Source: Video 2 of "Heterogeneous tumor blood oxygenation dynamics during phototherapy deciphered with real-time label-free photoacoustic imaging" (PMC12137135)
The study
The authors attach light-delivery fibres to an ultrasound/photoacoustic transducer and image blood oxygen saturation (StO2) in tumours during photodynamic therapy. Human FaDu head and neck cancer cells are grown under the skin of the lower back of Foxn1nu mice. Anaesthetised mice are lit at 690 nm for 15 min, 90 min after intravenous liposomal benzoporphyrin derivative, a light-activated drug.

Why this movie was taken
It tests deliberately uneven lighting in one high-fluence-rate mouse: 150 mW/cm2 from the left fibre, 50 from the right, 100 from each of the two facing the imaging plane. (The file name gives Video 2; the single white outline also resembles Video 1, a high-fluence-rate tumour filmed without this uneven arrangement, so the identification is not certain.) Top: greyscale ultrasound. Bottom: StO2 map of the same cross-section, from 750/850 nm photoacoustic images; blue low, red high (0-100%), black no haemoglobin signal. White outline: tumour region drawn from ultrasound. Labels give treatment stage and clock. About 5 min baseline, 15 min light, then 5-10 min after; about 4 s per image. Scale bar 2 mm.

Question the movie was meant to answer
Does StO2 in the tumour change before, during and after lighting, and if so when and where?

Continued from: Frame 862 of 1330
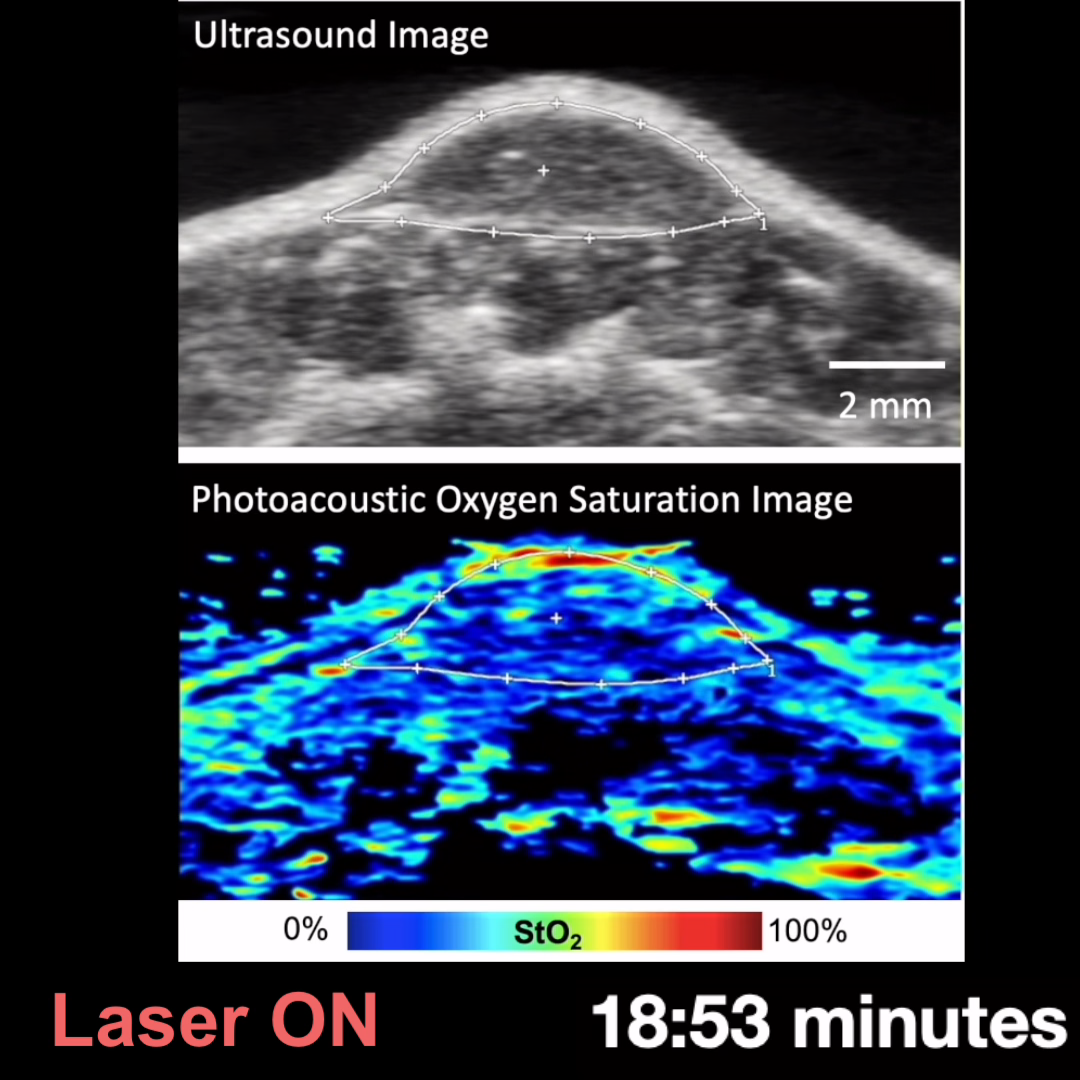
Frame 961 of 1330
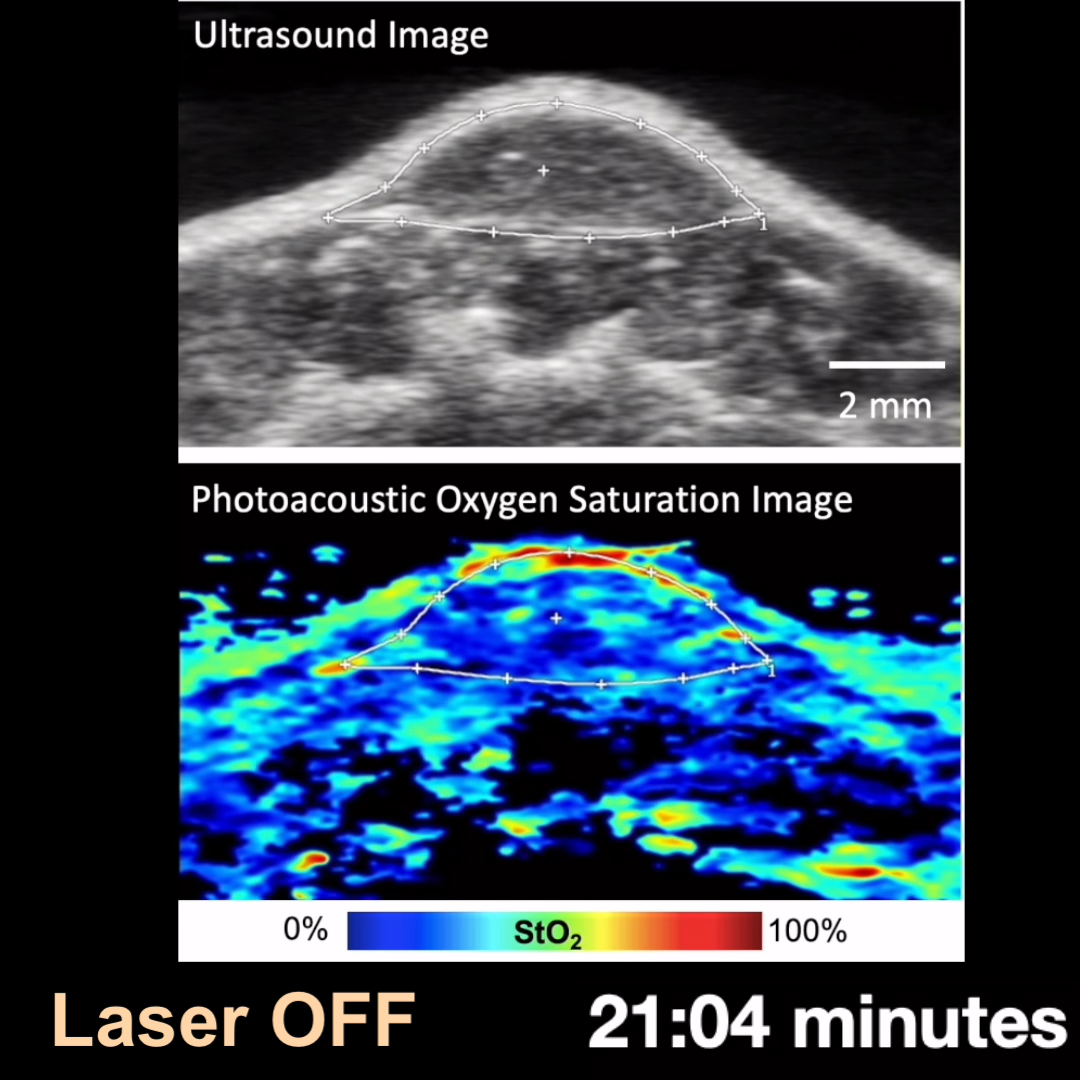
The tumour does not regain its oxygen when the light goes off, at about 20:00. Singlet-oxygen production stops almost at once without light, so well-perfused vessels should refill with oxygenated blood within seconds to tens of seconds; after a one-minute exposure in Photofrin-treated mouse tumours, tissue oxygen returned within a minute (PMC2150183). Most tumour blood here instead stays near 5-30% through 21:04, about a minute later, and the mean rises only from about 20% to 24%. Continuing photochemistry can no longer explain the deficit, which favours badly reduced flow, probably through blocked or constricted vessels, with cells extracting what little oxygen arrives.

The slight gains are slow and began before switch-off, with no clear step there. Blood beneath the tumour's left part gains about 5 points, to 25%. The small spots in the upper interior and at the right edge persist, and a new one appears on the deep margin right of centre, reaching about 45%. These are probably a few vessels regaining flow, rather than a sudden relief from photochemical demand.

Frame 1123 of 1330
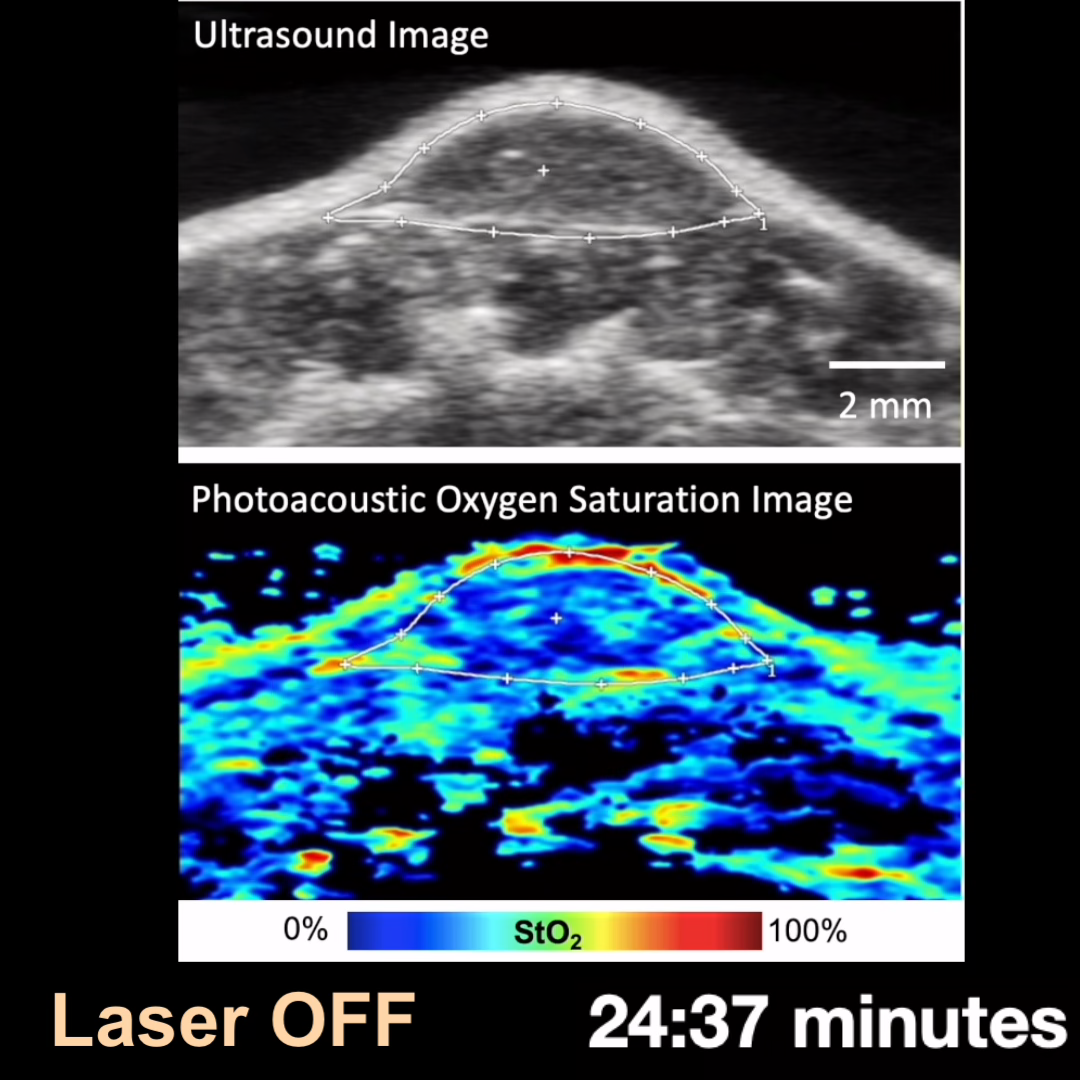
The tumour begins to regain oxygenated blood along its deep margin, while most of its interior stays at 5-30% more than four minutes after light-off. The spot on that margin right of centre, near 45% at first, rises from about 22:00 and reaches roughly 75-80% by 24:30. From about 23:00 the thin left base follows, from roughly 30% to 45%. Feeding vessels from the host bed are probably reopening at both places, as constriction relaxes or clots loosen. Depth bias could inflate the values, but that alone would not easily explain gradual local rises with steady ultrasound anatomy.

The interior gains little: the tumour mean goes from about 24% to 26%, with small patches of about 30-45% in the right half, and the centre stays near 15%. Flow through the smaller tumour vessels probably remains poor.

Host tissue beneath the tumour's left part changes only slightly, near 25-30%. The left-flank skin jumps to about 60-75% at about 24:30 in a granular map, so that gain is unproven.

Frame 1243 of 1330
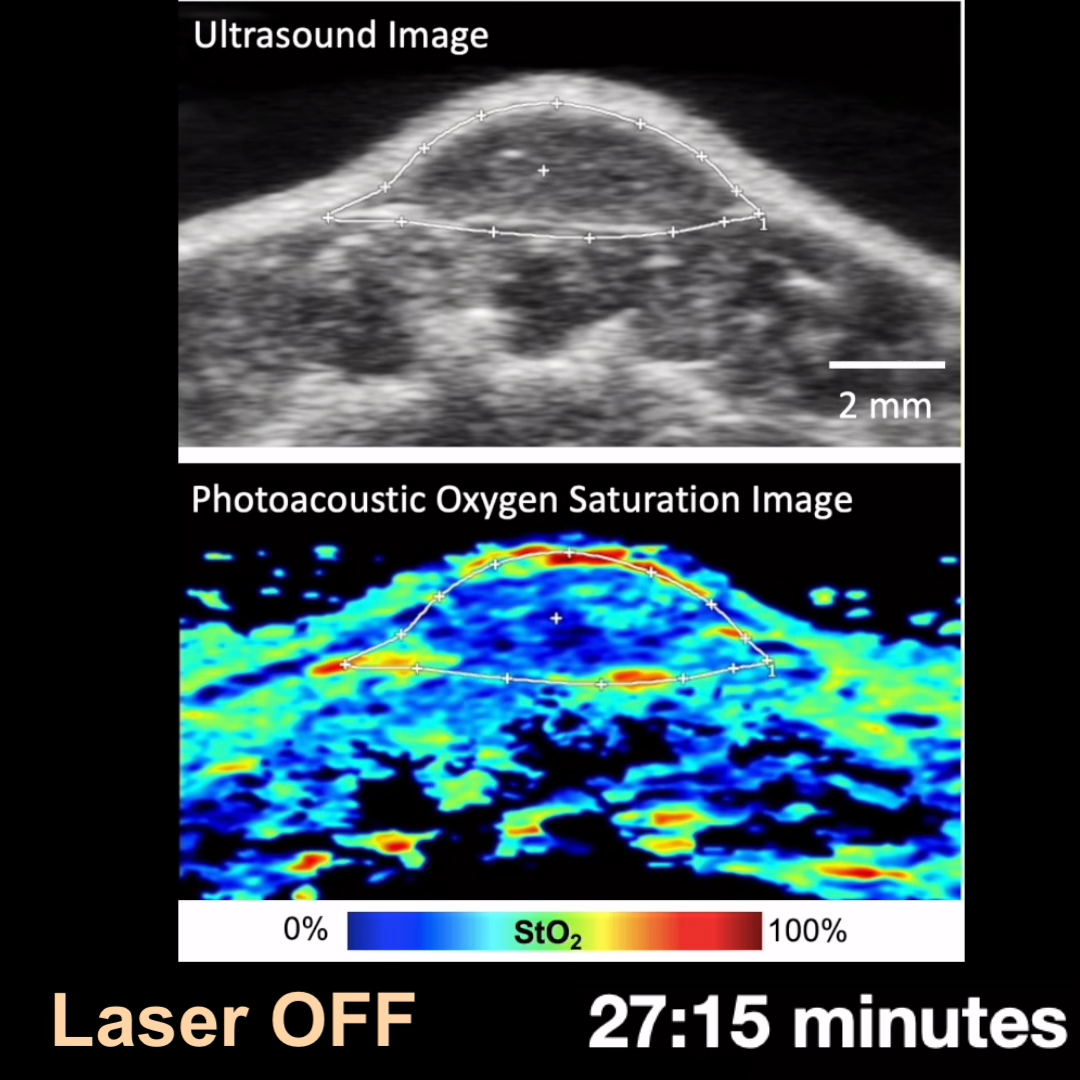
The tumour keeps regaining oxygenated blood from its borders with host tissue, while its interior stays near 5-30% about seven minutes after light-off. Blood along the thin left base rises gradually from roughly 45% to 55-65%, most clearly from about 26:00, and brightens along its length. Vessels entering from the host bed are probably reopening, with oxygen reaching the nearest tumour vessels first. The deep point right of centre holds about 75-80% and widens only slightly.

Recovery on both sides, including the one that failed first, suggests that closeness to surviving host vessels decides where oxygen returns. The central tumour does not follow, staying near 10-15%, so its small vessels probably remain blocked or constricted, although near-complete extraction from slow flow is still possible.

The left-flank skin's jump near 24:30 was not sustained: it falls back to about 45-50% by 25:28. The crest rim stays high.

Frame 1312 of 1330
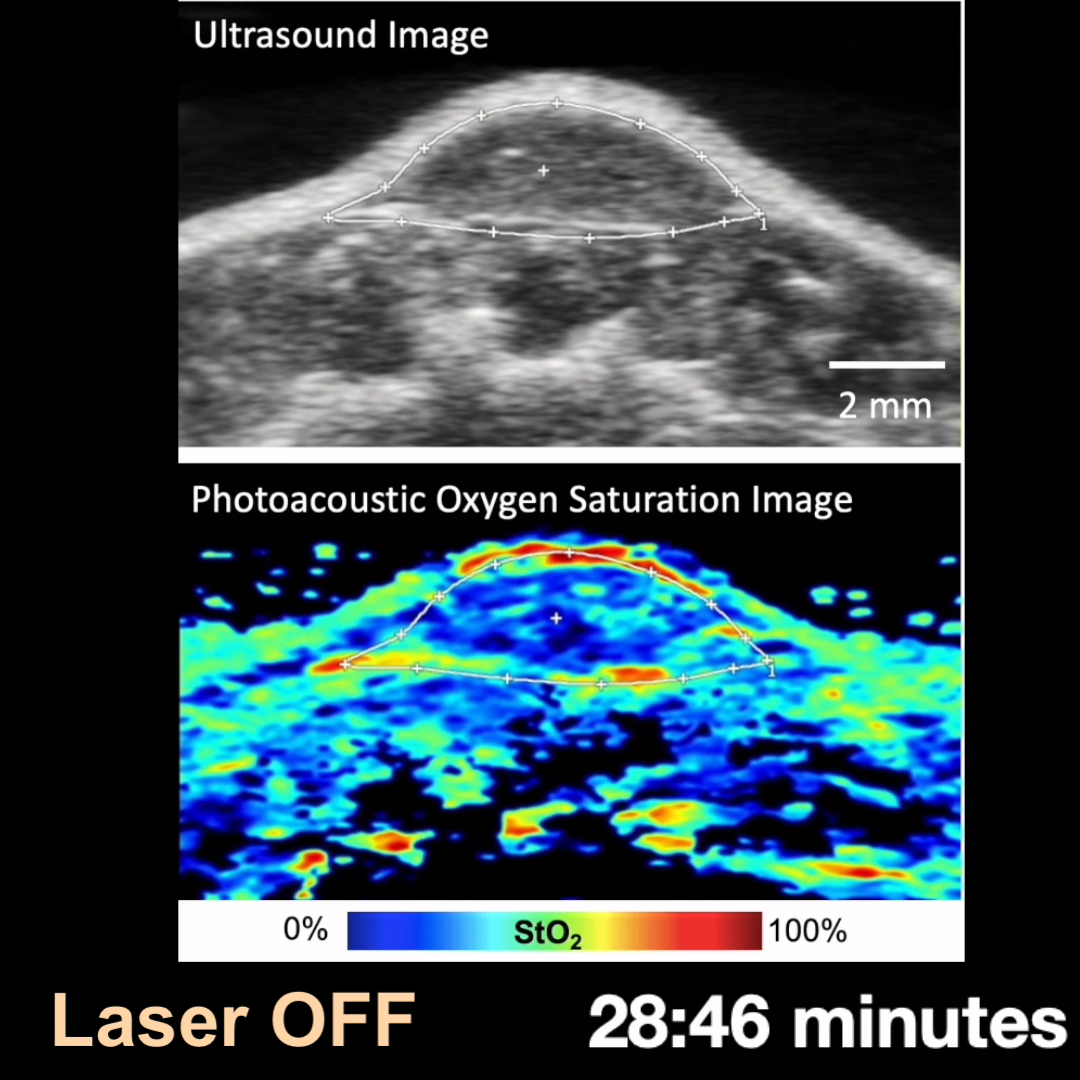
The tumour's recovery stays confined to its borders about eight and a half minutes after light-off. The better-supplied strip along the left base reaches farther inward, its inner end rising from about 20-25% to 40-45% just after 28:00, while the deep point right of centre holds near 80%. Most interior blood remains at roughly 5-30%, and about two thirds of the mass still reads below 30%, so reopening host vessels probably still feed few of the small tumour vessels. Lasting vessel injury would fit, though the film is too short to show whether closure is permanent.

The skin rim also gains on the left of the crest, from about 60% to 75%, mostly by 28:14, and keeps that gain. Improved inflow through skin vessels could explain it, again outside the core. The left-flank skin brightens at 27:31 but falls back, so it shows no net recovery. Right-flank tissue does not rise, which argues against a general systemic rise driving the border gains.

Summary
Host-derived vessels supply the tumour's oxygen, while cells and light-driven drug chemistry consume it; haemoglobin saturation records the balance. Before light, most tumour blood held about 80-95% (mean 84%), except a low pocket at the deep central margin. Around light onset (4:31-4:51; label "Laser ON" from 4:47) the mean fell to about 71% within 20 s, equally on both sides, as expected if singlet-oxygen production outran delivery. It then held near 71-73% for about a minute without regaining the baseline. The pocket spread from about 5:50. The whole mass collapsed from about 7:00, the left half passing its midpoint at about 7:44 and the right at 8:08, leaving most of the tumour at 5-30% by 11:11. Host tissue beneath first rose, then fell. The skin over the crest dimmed but later regained 75-95%.

Light-off (20:00) brought no rapid interior recovery, so reduced flow, probably from blocked or constricted vessels, explains the late deficit better than continuing photochemistry. Blood re-oxygenated at a deep point right of centre, faintly before switch-off and strongly from about 22:00, and along the left base from about 23:00. The tumour mean rose only from about 20% to 27% by 28:46.

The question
Yes, StO2 changes, and the movie shows clearly when and where in this cross-section. Frame 1 shows the high baseline, frame 241 the abrupt dip, frame 295 the lower plateau with a growing low core, frames 334-409 the collapse, and frame 511 near-complete loss. Frame 862 shows the floor persisting; frames 961-1312 show no interior rebound, mainly recovery at the borders.

It probably does not test uneven lighting. The study's other film outlines the tumour as two halves; there the left half falls from about 89% to 40% while the right stays above 70%, and the left recovers before light-off. Here the early dip is equal on both sides, the loss begins centrally, and the right half follows the left by about 25 s to the same floor. This tumour was therefore probably lit evenly, though its identity is inferred. One animal and no unlit or drug-free control limit any claim about cause, and the fall begins slightly before the label changes.

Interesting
First, the tumour lost oxygen in two phases: a quick step to a lower plateau, then collapse two to three minutes later. Photochemical demand may come first and vascular failure second. I am fairly confident of the timing, moderately of the mechanism. Photofrin-treated mouse tumours lit at 150 mW/cm2 also show blood flow rising, then falling steeply (PMC7353010). Benzoporphyrin derivative blocked rat tumour vessels with platelet aggregates when lit within 30 min of injection, but not after 180 min (PMC2362794). Simultaneous blood-flow imaging, with drug-only and light-only controls, would test it.

Second, host blood beneath the tumour rose to about 75-90% around 5:15-6:40 while the core fell. This could be host vasodilation, higher arterial saturation, a spectral artefact or, in part, a small lasting shift of the imaged plane, since the ultrasound texture changed over the same period and did not return. My confidence in a biological cause is low to moderate. Pulse oximetry, Doppler flow and multiwavelength unmixing with fluence correction could separate them.

Third, the skin rim regained saturation during light, and the deep borders recovered while the centre did not. Host-connected vessels may resist injury or reopen sooner, or surface drug may bleach. The pattern is clear, the cause speculative. Contrast-enhanced ultrasound, perfused-lectin labelling, clot histology and drug-fluorescence mapping at several times would test this, including whether closure lasts.

